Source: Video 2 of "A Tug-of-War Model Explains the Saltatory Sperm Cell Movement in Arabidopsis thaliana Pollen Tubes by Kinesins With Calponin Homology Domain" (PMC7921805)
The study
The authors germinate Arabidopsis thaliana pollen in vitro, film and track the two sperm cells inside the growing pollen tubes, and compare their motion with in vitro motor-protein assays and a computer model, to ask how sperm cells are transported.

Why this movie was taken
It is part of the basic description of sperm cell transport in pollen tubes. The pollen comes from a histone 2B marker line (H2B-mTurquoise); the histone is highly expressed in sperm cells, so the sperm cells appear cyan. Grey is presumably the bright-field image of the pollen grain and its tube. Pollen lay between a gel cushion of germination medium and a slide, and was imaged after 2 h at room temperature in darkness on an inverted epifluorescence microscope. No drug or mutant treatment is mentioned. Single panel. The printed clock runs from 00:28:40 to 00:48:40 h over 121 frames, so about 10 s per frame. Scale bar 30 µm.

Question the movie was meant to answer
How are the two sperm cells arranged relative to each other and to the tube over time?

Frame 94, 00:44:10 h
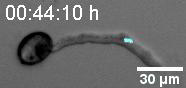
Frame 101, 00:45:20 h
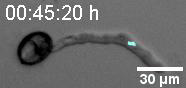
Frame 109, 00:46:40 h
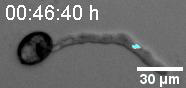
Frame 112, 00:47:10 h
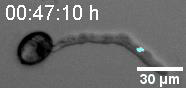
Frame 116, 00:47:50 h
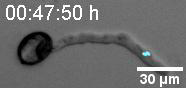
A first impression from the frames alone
The sperm pair is carried along the new tube direction without turning to face it. Seen: in the bend the merged H2B rod lies roughly parallel to the proximal shank. It then travels about 16 µm down the distal segment and starts back, while its axis rocks only modestly and stays about 40-50° off the local tube axis. Inference: a pair towed from its leading end by a tether to the vegetative nucleus, or sheared lengthwise in a narrow stream, should swing into line with the tube. Translation with almost no reorientation suggests forces spread over both cells, or two cells transported side by side at equal speed on separate tracks, or a lodged pair that cannot rotate. Sperm orientation may therefore be a memory of where the pair came from and not a readout of the transport direction. The axis is also close to the image horizontal, so compression stretching or tilt in depth must be excluded.

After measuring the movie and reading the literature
Sperm pair rides off-axis once, then turns
In one run in one pollen tube, the two sperm nuclei were carried about 9 µm just past a bend while lying roughly 45 degrees off the tube axis in the image, but they turned to within about 15 degrees of it some two minutes later, so the pose looks temporary and not like a memory of where they came from.

Not tested: depth, forces, the microtubule cage and the tether to the vegetative nucleus. What follows is one run in one tube, seen in projection.

A pollen tube carries two immotile sperm cells towards its tip in back-and-forth runs. This tube bends by about 40°, and the first reader saw the pair enter the new segment without turning to face it.

The pose is real. The pair advanced 16 µm between frames 97 and 116. For frames 103-118, about 150 s and 9 µm, it lay at -45 ± 2.7° to the tube, its nuclei only 2.3 µm apart in projection. Compression or camera axes do not make it: simulated 42° pairs come back at 42°, 11 equally compact real frames read 42-65°, and Video 1, a second encoding of the recording, agrees.

The memory reading is not supported. The file stops as the pair starts to turn. In Video 1 the misalignment falls from 45° to 13-15° in the 90 s after frame 289. The turn did not last: the fit returns to 30-44° before crossing the axis two minutes later, though the pair is then almost round and its angle weak. Nor did it simply keep the shank's direction: at frames 88-93 it lay at 12-20° and swung to horizontal while moving backwards. Other stays at this bend gave +41 to +49° and -10 to +18°.

Against my reading of ordinary wandering, this run is unusual. It is 1 of 7 episodes beyond 30° in Video 1 and the only one with real travel; the other off-axis stretches are brief or unsteady. Its steadiness alone is not rare (13th percentile of windows). Net forward speed is lower at large angles although mean speed is not, which tests nothing by itself. No independent movie repeats the run (0 of 2): Video 3 shows brief off-axis poses, and Video 4 a pair roughly along the tube, by eye.

I favour, at 60%, a compact, loosely held pair whose orientation drifts during transport. This is inference. Depth tilt may contribute, since separation halves and the pair later looks round.

The paper already makes the main point from this movie: the cells change position, so the cage changes orientation 'apparently without affecting the transport pattern', and it argues against towing. Figures 1-5 and 7 plot no pair angle. My open-access searches found none either. What is left as new is one measured run.

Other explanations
(1) Foreshortening: much of the pair's length points along the optical axis; 35% as a contributor (overlaps with the best explanation). For: separation falls from 5 to 2.3 µm and later to 1-2 µm as the pair looks round. Against: nuclei may truly approach. Undecidable in one plane. (2) Orientation held from the proximal shank: 10%. For: image angle near the shank direction (0-5°) for the whole run, and r = -0.28 with the tube tangent. Against: at frames 88-93 the pair was at 12-20°; it took its near-horizontal pose while moving backwards (93-97); other stays in the same bend gave +41 to +49° and -10 to +18°; it turned within about two minutes. (3) Forces spread over both cells, or cells side by side on separate tracks: 15%. For: the two nuclei are about 1.6 µm apart both along and across the tube, and the pair moved without a swing. Against: no tracks seen; the paper pictures one cage. (4) Lodged pair unable to rotate: 5%; it moved both ways and later rotated. (5) Compression or camera artefact: <3%. Towing by a tether to the vegetative nucleus is untested: neither is labelled.

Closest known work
PMC7921805 (opened; the source and nearest): same movie, reports position change and cage reorientation without effect on transport; gives no angles and nothing on the bend. Left as new: one measured run of about 150 s at about 45°. PMC11211427 (opened, matched passages): microtubules and actin in transport of the male germ unit; no sperm-pair angle in those passages. PMC7529407 (opened, matched passages): order of vegetative nucleus and sperm cells in wit12/wifi; not pair angle. PMC11828830 (searched inside, no match). PMC8062503, PMC4765795: abstracts only. Hamamura 2011, cited by the source for back-and-forth movement: not read.

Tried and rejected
Compression artefact and camera-axis bias: rejected. Lodging: mean speed in Video 1 is similar across misalignment classes (67, 60, 64, 59 nm/s for 0-10, 10-20, 20-30, 30-50°), but net forward speed falls (30, 15, 14, 12 nm/s), which sits less well with 'no effect on transport'; frames are autocorrelated and position differs between classes, so neither trend is a test. Steadiness: see best_explanation. Video 3: median misalignment 15°, 22% of 152 frames >30°, but the tube axis was drawn by hand and the blobs are noisy. Video 4: by eye only. Angles of near-round blobs are unreliable; Video 1 frames 334-341 give no usable angle. Movie speeds near 60 nm/s against the paper's means near 11 nm/s were not pursued.

